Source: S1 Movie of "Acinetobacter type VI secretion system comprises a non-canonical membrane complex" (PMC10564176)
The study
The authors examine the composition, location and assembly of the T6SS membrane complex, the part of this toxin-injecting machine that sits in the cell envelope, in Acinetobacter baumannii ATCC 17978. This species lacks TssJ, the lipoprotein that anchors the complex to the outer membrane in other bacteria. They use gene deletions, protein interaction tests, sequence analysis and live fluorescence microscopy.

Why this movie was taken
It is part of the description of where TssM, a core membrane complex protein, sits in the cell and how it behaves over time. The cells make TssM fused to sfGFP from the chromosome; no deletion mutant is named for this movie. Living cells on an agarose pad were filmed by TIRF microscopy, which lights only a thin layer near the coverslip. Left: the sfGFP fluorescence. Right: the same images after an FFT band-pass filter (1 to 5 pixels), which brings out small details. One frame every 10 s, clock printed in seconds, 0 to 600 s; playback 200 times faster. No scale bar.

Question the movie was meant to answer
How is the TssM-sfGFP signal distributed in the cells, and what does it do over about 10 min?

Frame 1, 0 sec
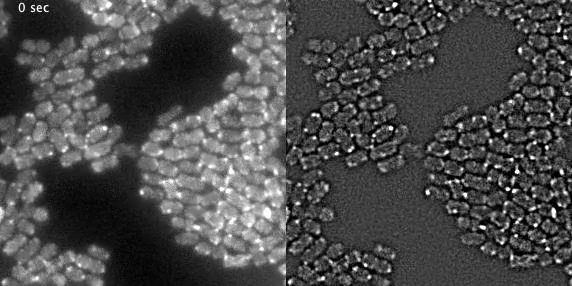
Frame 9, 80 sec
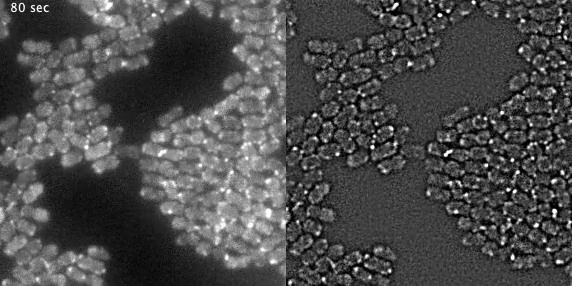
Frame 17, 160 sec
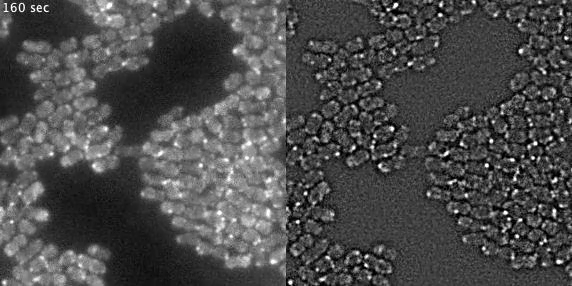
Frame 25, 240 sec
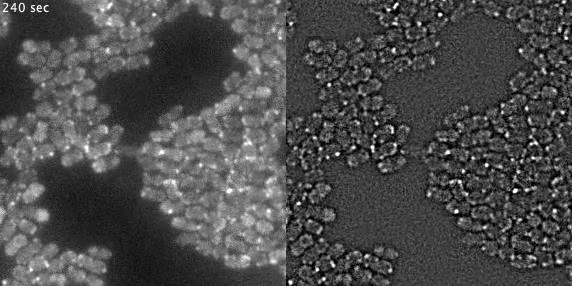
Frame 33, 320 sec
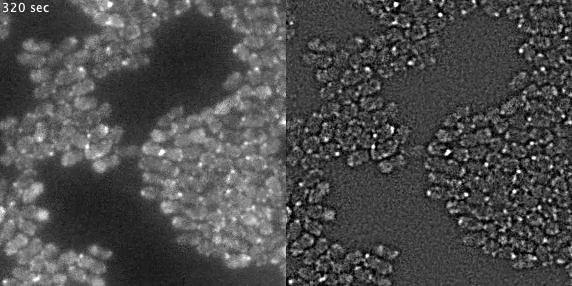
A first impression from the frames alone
The tip TssM cluster gains signal early and keeps it while the surrounding cell signal fades. Seen: a modest focus at 0 s becomes a bright spot or streak by 50-90 s. It remains one of the most distinct foci to 600 s, with only brief partial dips at 230 and 400 s. The average cell signal falls over the same period. Established: sfGFP in one illuminated layer should bleach broadly alike wherever it sits. Inference: an inert, closed aggregate should fade in step with its cell, so holding its contrast hints at slow TssM exchange or recruitment from the diffuse pool, or release of fresh unbleached protein into the TIRF layer. A cluster lying closer to the coverslip, or settling toward it, could give the same result. If exchange is real, the envelope complex would be stable in position but open in composition, despite the absence of TssJ.

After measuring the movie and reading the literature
A lasting bright TssM spot that still fades
One bright spot of the secretion-machine protein TssM, lying where the ends of two neighbouring bacteria meet, is visible for the whole 10 minutes, but each frame of the film was rescaled and the spot is clipped at white, so whether it truly brightens early or fades more slowly than its cells depends on how it is measured.

The tests this claim needs most cannot be run: raw unclipped intensities, FRAP or photoconversion, a z series and an untagged strain. There is no second movie. What follows concerns one focus in one movie.

Seen: the spot near the tip of the large patch, where two cell ends meet, is present in 61 of 61 frames and has the highest average local contrast in the field. It hardly drifts. Its dips at 230 and 400 s, and another at 480-490 s, are not shared by other foci.

The displayed brightness is not raw. The frame mean is nearly constant while background triples and contrast nearly halves, so frames were rescaled; noise indicates an extra gain of about 1.5-1.6 by the end. The spot is at or near white almost throughout. Simulated clipping makes a focus that fades exactly with its cell read between 0.41 and 0.63.

With gain removed, signal falls after 60-140 s by every method, but by different amounts: to 0.48-0.52 with two-spot fits, 0.38 with a free ellipse, 0.73 with a fixed round spot, and 0.68 without clip handling. Its two own cells both fall to 0.42. 'Keeps it' therefore fails in absolute terms. Whether it outlasts its cells is unresolved. Against my reading, three of four methods place it above them, and by one common fit it is 2nd to 5th slowest-fading of 37-38 foci.

The early gain is visible in the display, but fits disagree: 1.12-1.34 for two spots, 0.91 and 0.82 for single-spot models, relative to the first three frames. I had read the streak as two foci in two cells; a single ellipse fits better in 59 of 61 frames, so that is only a possibility.

Mechanism is untested. Exchange with a pool that has faded more should draw a focus towards the pool, so persistence would need net addition, an unbleached reservoir or weaker light at curved poles. Bleaching plus rescaling and clipping is the simplest account, not a proven one.

The paper already reports fixed and intermittent TssM clusters, with traces lasting 610 s. A targeted search of its text found no FRAP, bleaching or turnover analysis. Elsewhere, EAEC has stable T6SS foci, Vibrio sheaths have been partly photobleached, and a type III ring protein exchanges by FRAP. What is left as new is one focus's time course, which this file cannot settle.

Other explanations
1. Slow exchange, recruitment or release of unbleached protein (about 10%). Needs FRAP or photoconversion; cannot be run. For: possible early gain; high rank in slow fading. Against: one-for-one exchange with a more faded pool would pull the focus towards the pool, so holding it needs net addition or a separate reservoir; all four methods show net loss after 60-140 s.
2. Depth: the junction moves in the TIRF layer, or curved poles are lit more weakly and bleach slower (about 25% as a contributor). Needs z data; cannot be run. Against a field-wide shift: other foci and sharpness steady at the dips. A local tilt is not excluded.
3. Fast-bleaching autofluorescence in the diffuse signal (about 20% as a contributor). Needs an untagged strain; none. Against: in early selections the median focus (0.37) fades about as much as the two measured cells (0.42).
4. Partial disassembly or firing at the dips. Needs a sheath marker; absent here. For: the paper describes cycles. Against: partial dips of 1-2 frames.
5. Noise or compression alone: rejected for the existence of the focus (61 of 61 frames), not for the size of its gain or excess retention.

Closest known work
Nearest: PMC10564176, the source (opened): same fusion and movie; fixed clusters lasting the whole recording and intermittent clusters. Left as new: only the intensity time course of one focus, which this file cannot settle.
PMC4604203 (opened in passages): EAEC baseplate foci stable and static, TssM forms discrete foci; TssJ-containing system; no turnover measurement in the passages read.
PMC5511345 (opened in passages): partial photobleaching of the Vibrio sheath; static initiation point; not membrane-complex turnover.
PMC12603124 (opened in passages): FRAP shows SctD exchange in a type III membrane ring, half-time 176.5 s; the kind of test needed; different machine.
PMC10618060 (opened in passages): fixed TssM/TssL, mobile TssJ in Serratia.
PMC7614798 (opened in passages): TssJ-independent firing; no focus dynamics in the passages read.
Searches in checks (titles and abstracts only) returned no FRAP study of a T6SS membrane complex.

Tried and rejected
Drift: rejected as cause of the gain. Field-wide focus change: rejected as cause of the dips. Display brightness taken as raw: rejected. Band-pass panel for intensity: clipped at 255 at this focus.
Withdrawn from my first version: (a) 'early gain is real', because it reverses in two of three fit families; (b) growth mainly on the eastern side: the east-west difference shrinks to 1.13-1.17 vs 1.08-1.10 with wider spots; (c) 'best read as two foci', because a single ellipse fits better in 59 of 61 frames; (d) a single retention value of 0.52, because methods span 0.38-0.73; (e) playing down its rank: it is 2nd to 5th of 37-38 by a common clip-excluded fit.
Gain uncertainty does not affect the focus/cell comparison: any gain scales both.

